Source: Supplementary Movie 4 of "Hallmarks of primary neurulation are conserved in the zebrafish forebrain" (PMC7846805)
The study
The authors use fixed sections and live confocal imaging of zebrafish embryos, at about 2 to 10 somites (10-14 h after fertilization), to examine how the anterior neural plate is shaped into the forebrain.

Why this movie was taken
To follow cell shape and tissue form live in transverse view. The embryo is a Tg[emx3:YFP] transgenic with no other treatment stated, injected with RNA for membrane-targeted RFP. Magenta is membrane RFP, expressed ubiquitously, and outlines cells. Green is YFP, marking telencephalon precursors at the lateral edges of the plate, which the authors call neural fold cells. Single panel. Added marks: a cyan arrowhead for the basal surface of neural fold cells, and white lines for YFP-expressing telencephalon cells. Zeiss LSM 900 confocal, 20x. The printed clock runs from 05:00 to 60:00 in the usable frames, read as minutes:seconds. The exact stage and frame interval are not stated, and no scale bar is visible.

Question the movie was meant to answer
What happens to the shape and position of the YFP-positive cells, including their basal surface, over the recording?

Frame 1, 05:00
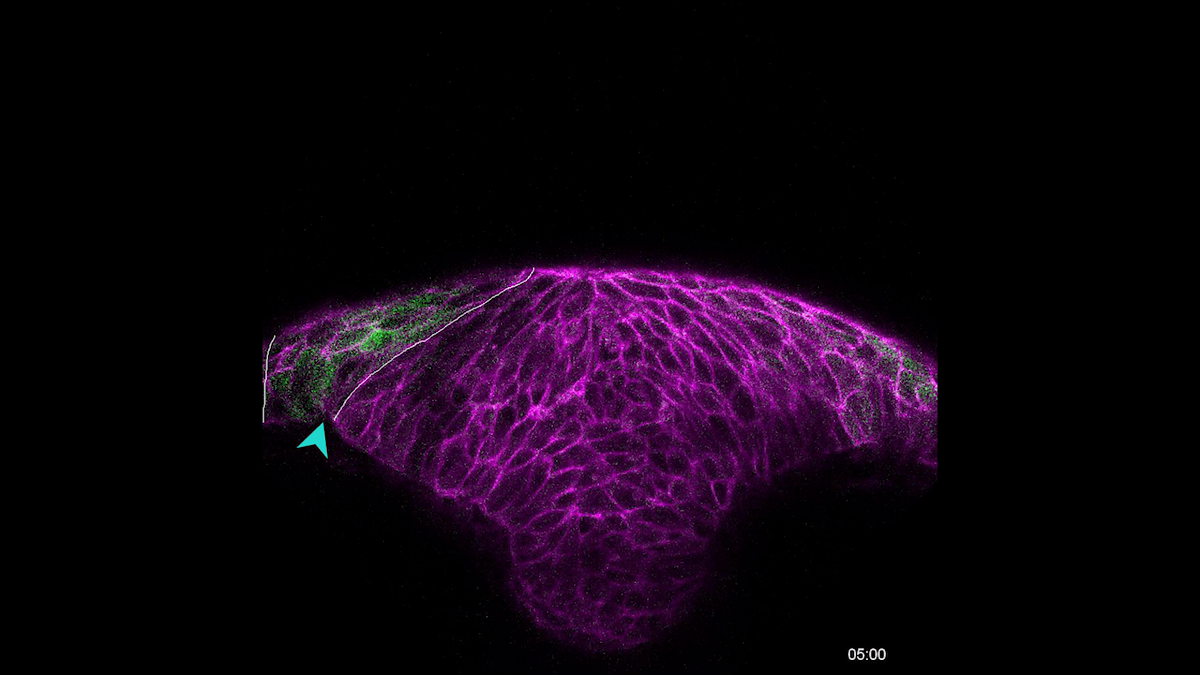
The anterior neural plate, seen here in transverse view, is the epithelial sheet that becomes the forebrain. Telencephalon precursors, marked by emx3:YFP, occupy its two lateral edges, the neural folds, while unlabelled neural cells lie between them. In zebrafish, the plate generally narrows and thickens as cells converge on the midline, elongate and turn inward, so that lateral cells end up dorsal. Neural fold cells have a basal surface on the deep side of the tissue and an apical end directed toward the midline. The movie asks how these cells change shape and position, and whether their basal surface changes, as the folds move in.

Morphogenesis is already under way. The plate is thick and wedge-shaped rather than flat, and its medial cells are elongated, with membranes fanning outward from a focus at the dorsal midline, which suggests that narrowed cell ends gather there. The YFP-positive cells remain lateral on both sides. In the outlined fold they are stretched obliquely beneath the surface, and their territory tapers toward the midline from a broader basal side at the arrowhead. The rounded mass beneath the midline is probably underlying axial mesendoderm, though it carries no identifying marker. One frame cannot tell us whether the narrowing is active constriction or the result of neighbours pulling or pushing.

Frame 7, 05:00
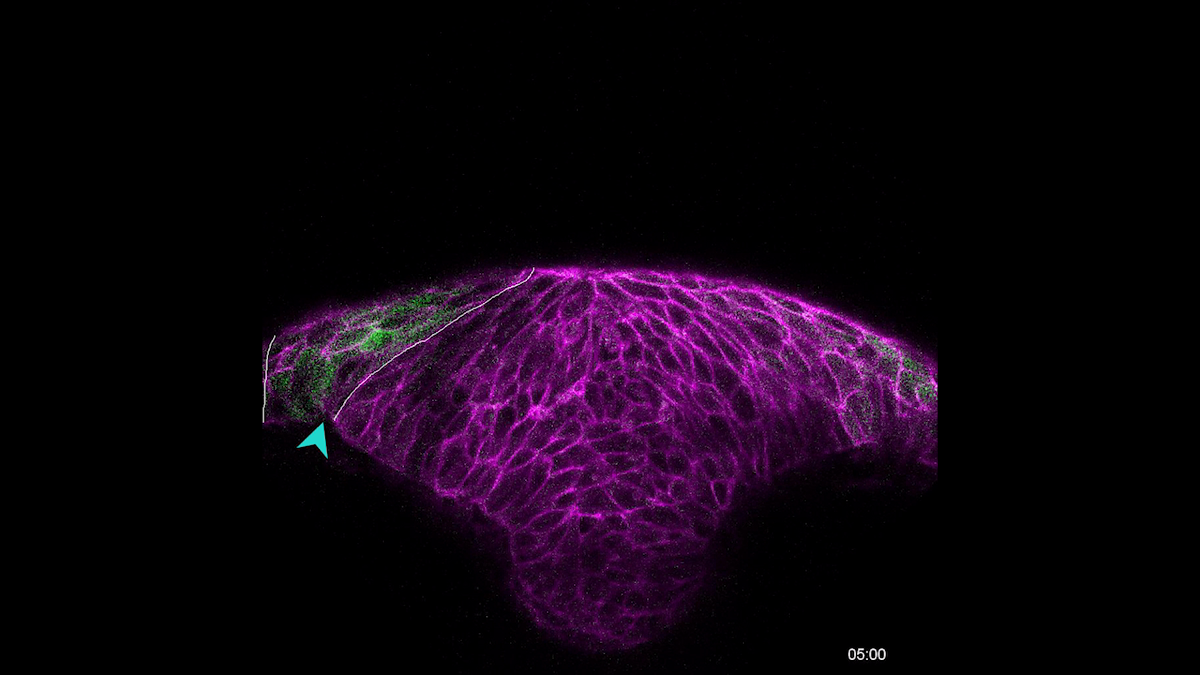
The neural plate shows no change here: the clock still reads 05:00 and every membrane outline is in the same place. This is one time point held on screen, so it says nothing about whether the tissue was moving or paused.

It does fix the starting state for the neural fold cells. On the marked side, the YFP-positive cells still reach the deep surface with a broad basal side, while the rest of their territory slants toward the midline. In the opposite fold, weakly YFP-positive cells also lie at the lateral edge, and one or two of them meet the deep surface with a fairly wide base. If the folds later move inward because these cells shrink their basal surface, that width should fall as the cells lengthen. If neighbours simply carry them inward, they could shift with little basal narrowing.

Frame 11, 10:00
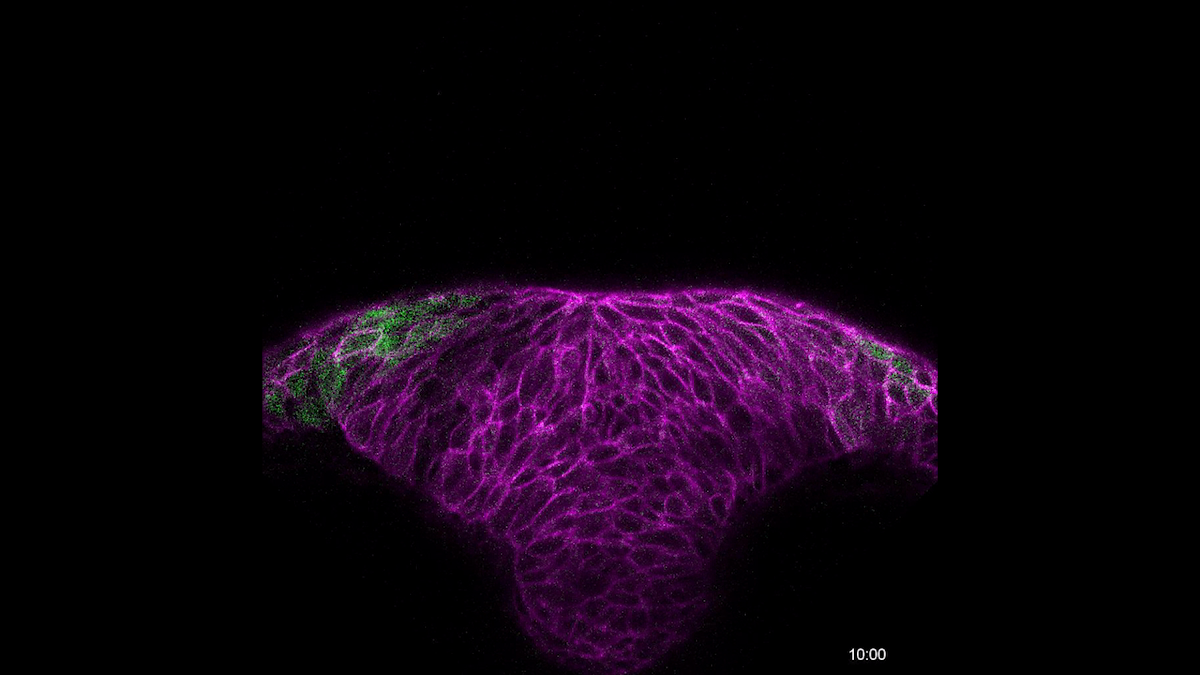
The medial neural plate is sinking relative to its lateral edges, which fits the start of a shallow midline groove. Five minutes ago the dorsal surface was domed. Now it is nearly flat, with a slight dip where the elongated medial cells converge, and their membranes meet there in a clearer V above a straighter midline seam. Constriction of the apical ends at this focus, with the cells lengthening below it, could draw the surface down. However, the deep mass beneath has moved down by about as much, so the midline tissue has shifted as a column rather than visibly shortened, and drift or a slightly different optical plane could contribute.

The neural folds are already converging. The tissue at the base of each fold has moved inward from opposite sides, closing the distance between the two bases by about 4%, which sideways drift cannot produce. The YFP-positive cells nevertheless remain oblique beneath the surface, and their deep side still looks broad, without clear basal narrowing. Groove formation and fold convergence therefore start together here, before any obvious change in fold cell shape. The stronger YFP may reflect reporter accumulation or the plane sampled.

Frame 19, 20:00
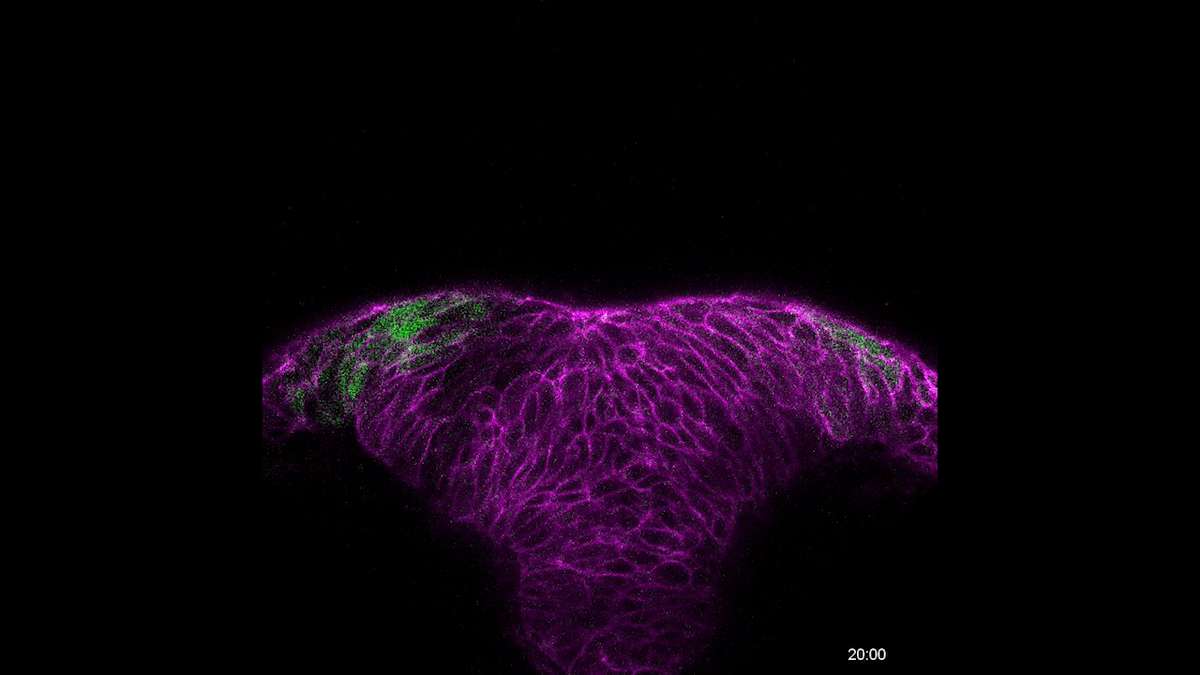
The neural plate is now bending at its midline: the shallow dip has become a distinct groove, while the shoulders on either side have stayed at nearly the same height. Whole-tissue drift therefore cannot explain the sinking. Membranes of the medial cells crowd into a compact, bright patch at the groove floor, and narrow cell profiles fan out below it. This fits apical constriction, probably driven by actomyosin, although neither actin nor myosin is labelled. Medial cells may also sink by wedging between deeper ones, as core cells of the zebrafish eye field are known to do (PMC3898423). The deep tissue has descended about twice as far as the surface, so the medial plate has not thinned and is probably elongating.

Both neural folds keep converging at a steady pace. Their bases have closed by a further 6% or so from opposite sides, which sideways drift cannot produce. On the strongly labelled side, the cells remain oblique and basal constriction is not yet clear. The outermost labelled cells along the deep edge are losing YFP signal while their neighbours stay bright, so a narrower labelled base need not mean that any one cell has narrowed. Pulling by the medial tissue, pushing from lateral tissue or the fold cells' own activity could each contribute to the convergence.

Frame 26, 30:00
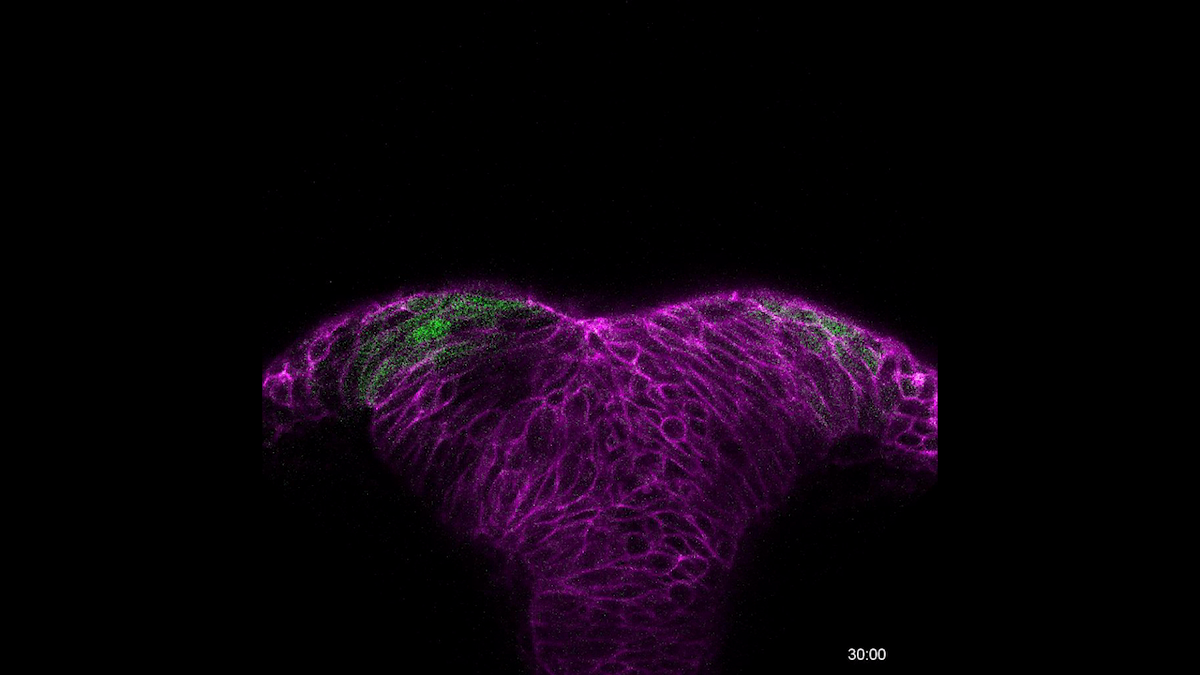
The neural fold cells are now lengthening as they converge. On the strongly labelled side, YFP-positive cells sweep in long, nearly parallel arcs from the notch beside the plate toward the groove. Their leading ends have advanced about twice as far as the fold's base, and most of that advance came in the last five minutes, so simple carriage of the whole fold cannot account for it. The base has kept moving inward too, well beyond the tissue's slight sideways drift, so elongation adds to convergence rather than replacing it.

The labelled basal side looks much tighter, but part of this is a change in which cells are labelled. The outermost, wide-based cells no longer show YFP, although cell outlines remain in their place, and the cells now forming the base were already tapered at 10:00. Because YFP is usually stable, labelled cells have probably left the optical plane. Basal constriction remains a candidate, and pulling from the midline may help stretch the cells.

The opposite fold has advanced against the drift, confirming convergence. Between the folds the groove has deepened into a wider V, and its floor and the deep tissue have moved apart, supporting medial elongation.

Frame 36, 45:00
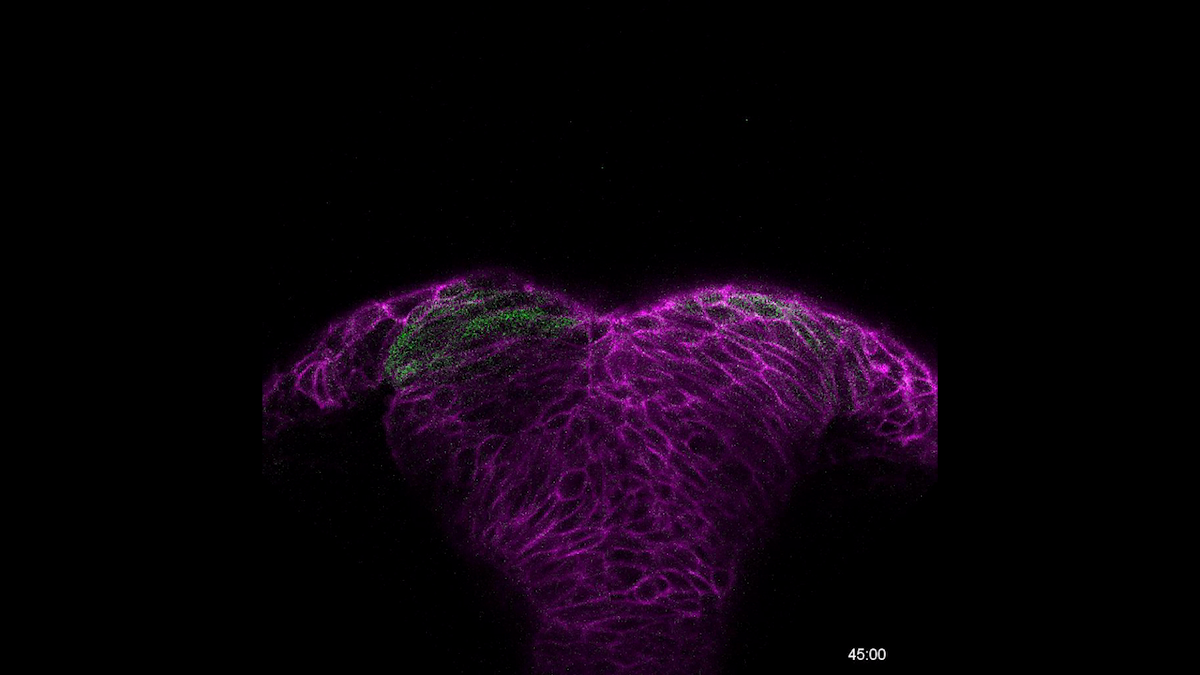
The neural folds are closing on the midline, and the YFP-positive cells now span almost from the deep notch to the groove. On the strongly labelled side, their leading ends reach the midline seam. Their basal ends converge into a compact point at the notch, against a sharper lateral border of unlabelled, probably non-neural, cells. The notch continues its inward movement and now climbs dorsally as well, so the whole fold is being displaced while its cells lengthen. The compact taper fits basal constriction, though the membranes do not show whether narrowing is active, and the earlier loss of labelled cells from the base makes its extent uncertain.

The weaker fold follows: its labelled cells extend farther toward the midline beneath the surface, while its notch also moves inward. Because both sides converge, drift cannot explain it.

The groove has become a narrower, steeper V, now mainly because the shoulders rise and approach each other rather than because its floor sinks. Deep tissue has descended further, so the plate is narrowing as it lengthens dorsoventrally, consistent with convergence, although some change of optical plane may contribute.

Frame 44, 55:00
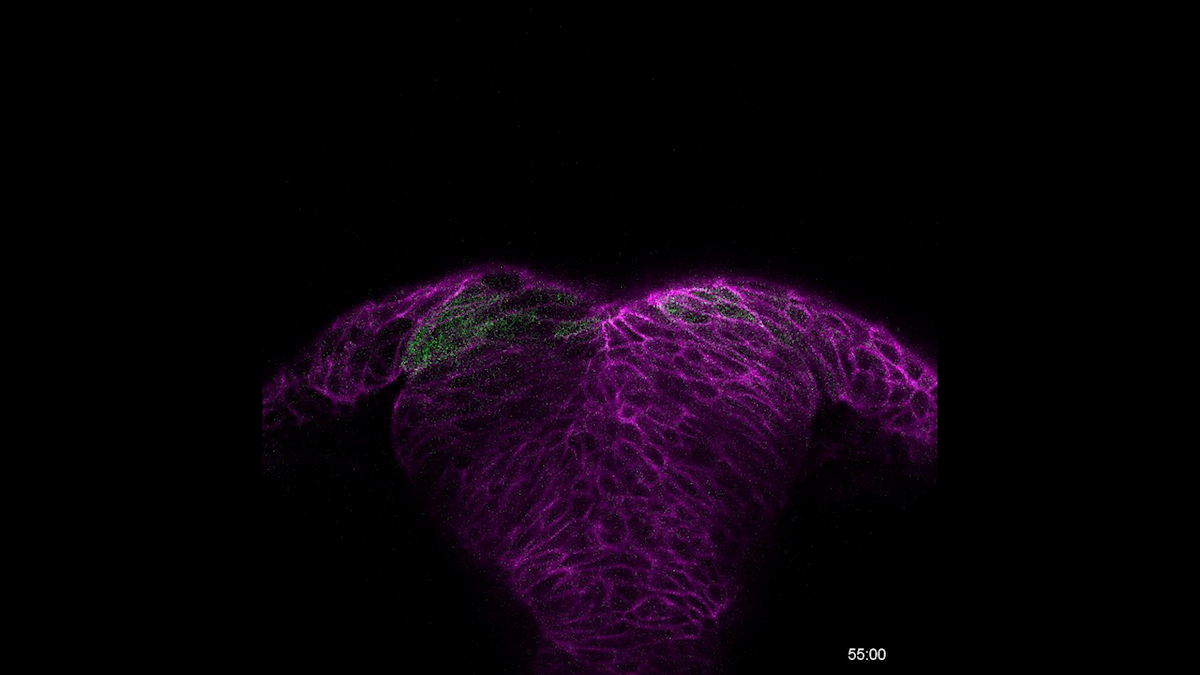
The neural folds continue to converge, and the weaker side is now catching up. The leading YFP-positive cells there have roughly halved their distance to the groove, and its notch has moved inward and dorsally. The strong fold's notch also moves inward, by a smaller amount, and climbs dorsally. The deep midline tissue shifts slightly the other way, so drift does not account for this.

The strong fold's labelled cells still taper to a compact basal point. The notch now cuts in above a rounded, outward-bulging plate margin that has stopped moving inward, so the indentation is local to the fold's base rather than a squeeze along the whole flank. The bulge is probably the eye field, whose cells in zebrafish converge less than other neural cells and form lateral bulges as the keel forms (PMC3898423). Basal constriction fits the notch, perhaps helped by pushing from lateral ectoderm. YFP has dimmed midway along these cells, probably because of the optical plane.

At the groove, short membranes fan from closely spaced cell ends, consistent with sustained apical narrowing. The groove has not deepened, yet deep tissue keeps descending, so elongation of the plate continues without further invagination.

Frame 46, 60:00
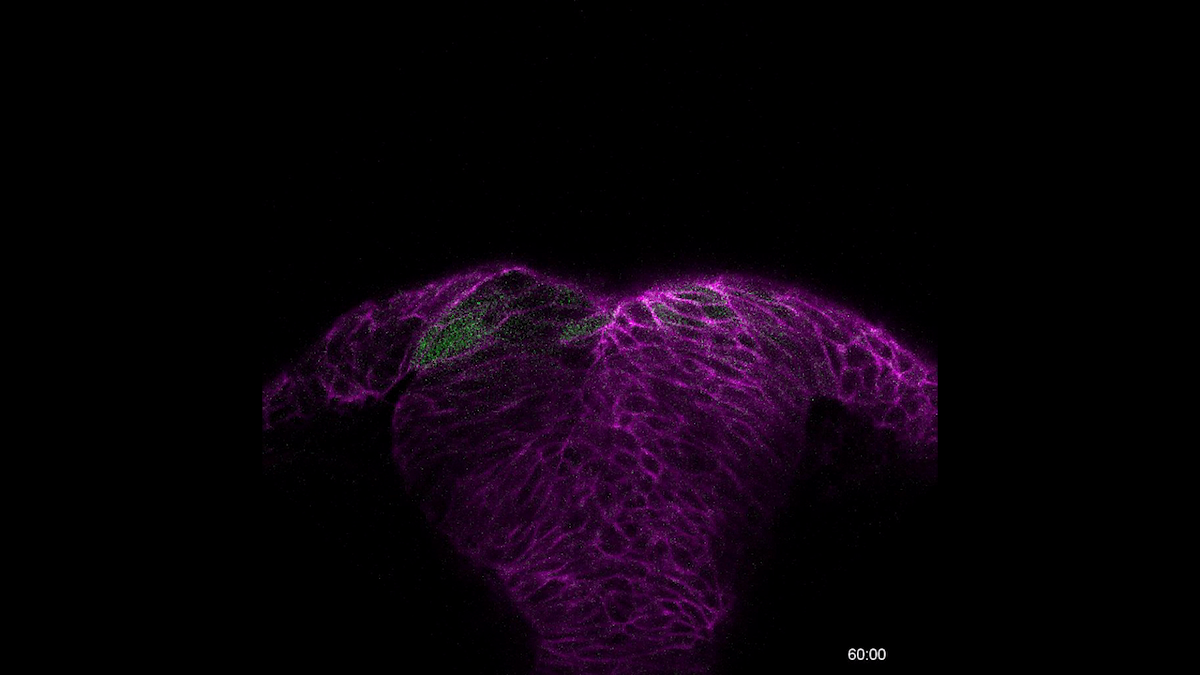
The leading telencephalon precursors of the two folds have almost met at the midline, although the fold crests are still apart, and the groove between them is now closing rather than deepening. Its walls have drawn slightly closer and its floor has risen a little, while deep tissue keeps descending. The plate therefore still lengthens dorsoventrally as it narrows. On the weaker side, the leading YFP-positive cells have cut their remaining gap to the groove by about a third, leaving only a few unlabelled profiles between them and it. The opposite fold's leading cells already abut the seam.

On the strongly labelled side, the tapered basal tip moves inward while the bulging plate margin below stays put, so the notch becomes a slanting slit beneath the neighbouring ectoderm. The weaker fold's notch also moves inward, which rules out drift alone. Since 05:00, the bases of the two folds have converged by nearly 30%, and the strong fold's labelled territory has lengthened by about 60%, almost all of it after 25:00. Its base has ended compact, which fits basal constriction, but membrane outlines cannot separate that from ectodermal pushing, midline pulling or labelled cells leaving the plane. The YFP gap along the strong fold probably reflects cells leaving the optical plane.

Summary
The anterior neural plate is reshaped into forebrain as medial cells form a transient groove and lateral neural fold cells converge on it. At 05:00 the plate is already thick, its surface domed, and the YFP-positive telencephalon precursors lie laterally with a broad basal side. Midline sinking and fold convergence start together: by 10:00 the midline dips and both fold bases have moved inward, and they keep converging steadily, by nearly 30% at 60:00. A distinct groove forms by 20:00, where crowded, narrow cell ends suggest apical constriction. The fold cells change shape later. On the strongly labelled side the YFP territory lengthens only after 25:00, forms long arcs by 30:00, and by 45:00 reaches from a compact basal point to the midline seam. The weaker fold follows, nearly reaching the groove by 60:00. Meanwhile the groove deepens, steepens, then begins to close as its floor rises and its walls draw together, while deep tissue keeps descending. The plate thus narrows and lengthens dorsoventrally. Active constriction, midline pulling and ectodermal pushing may all contribute; no force was measured.

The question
The YFP-positive cells elongate toward the midline, and both folds move inward and dorsally. The movie answers the shape and position question clearly for the strong fold. Its labelled basal side goes from broad at 05:00 and 10:00 to a compact point at 45:00 and 60:00, but this comparison overstates narrowing. Between 15:00 and 30:00 the outermost wide-based cells lose YFP signal while cell outlines remain in their place, and the cells left at the base were already tapered at 10:00. The base at 05:00 is also cut by the edge of the field. The weaker fold shows the convergence, but its basal narrowing is harder to follow. Convergence begins before clear elongation or a tighter base, and about half of the strong notch's inward movement is done by 30:00. The cause is only partly addressed: the tapered base fits basal constriction, but one plane cannot show that individual cells narrowed or that narrowing is active.

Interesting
1. Dorsoventral lengthening continues after the groove stops deepening at about 45:00. Groove formation and plate elongation may be partly separate processes. Moderate confidence, since the optical plane may shift. Volumetric tracking with local ablation of the groove floor would test it.

2. Large rounded cells appear inside the plate, away from the midline at 30:00 and near it at 45:00. They may be dividing, which could loosen the tissue and let neighbours rearrange. Low confidence, because rounded profiles can also be cross-sections. A histone reporter would identify mitoses, and blocking division would test their role.

3. Unlabelled, probably ectodermal cells lateral to the strong fold form a sharp border by 45:00 and overhang a slanting slit by 60:00. Neural and non-neural tissue may be separating at the fold's base while the ectoderm pushes inward. The slit is clear; the push is a guess. Laminin and ectoderm reporters, with laser cuts in the ectoderm, would test both.

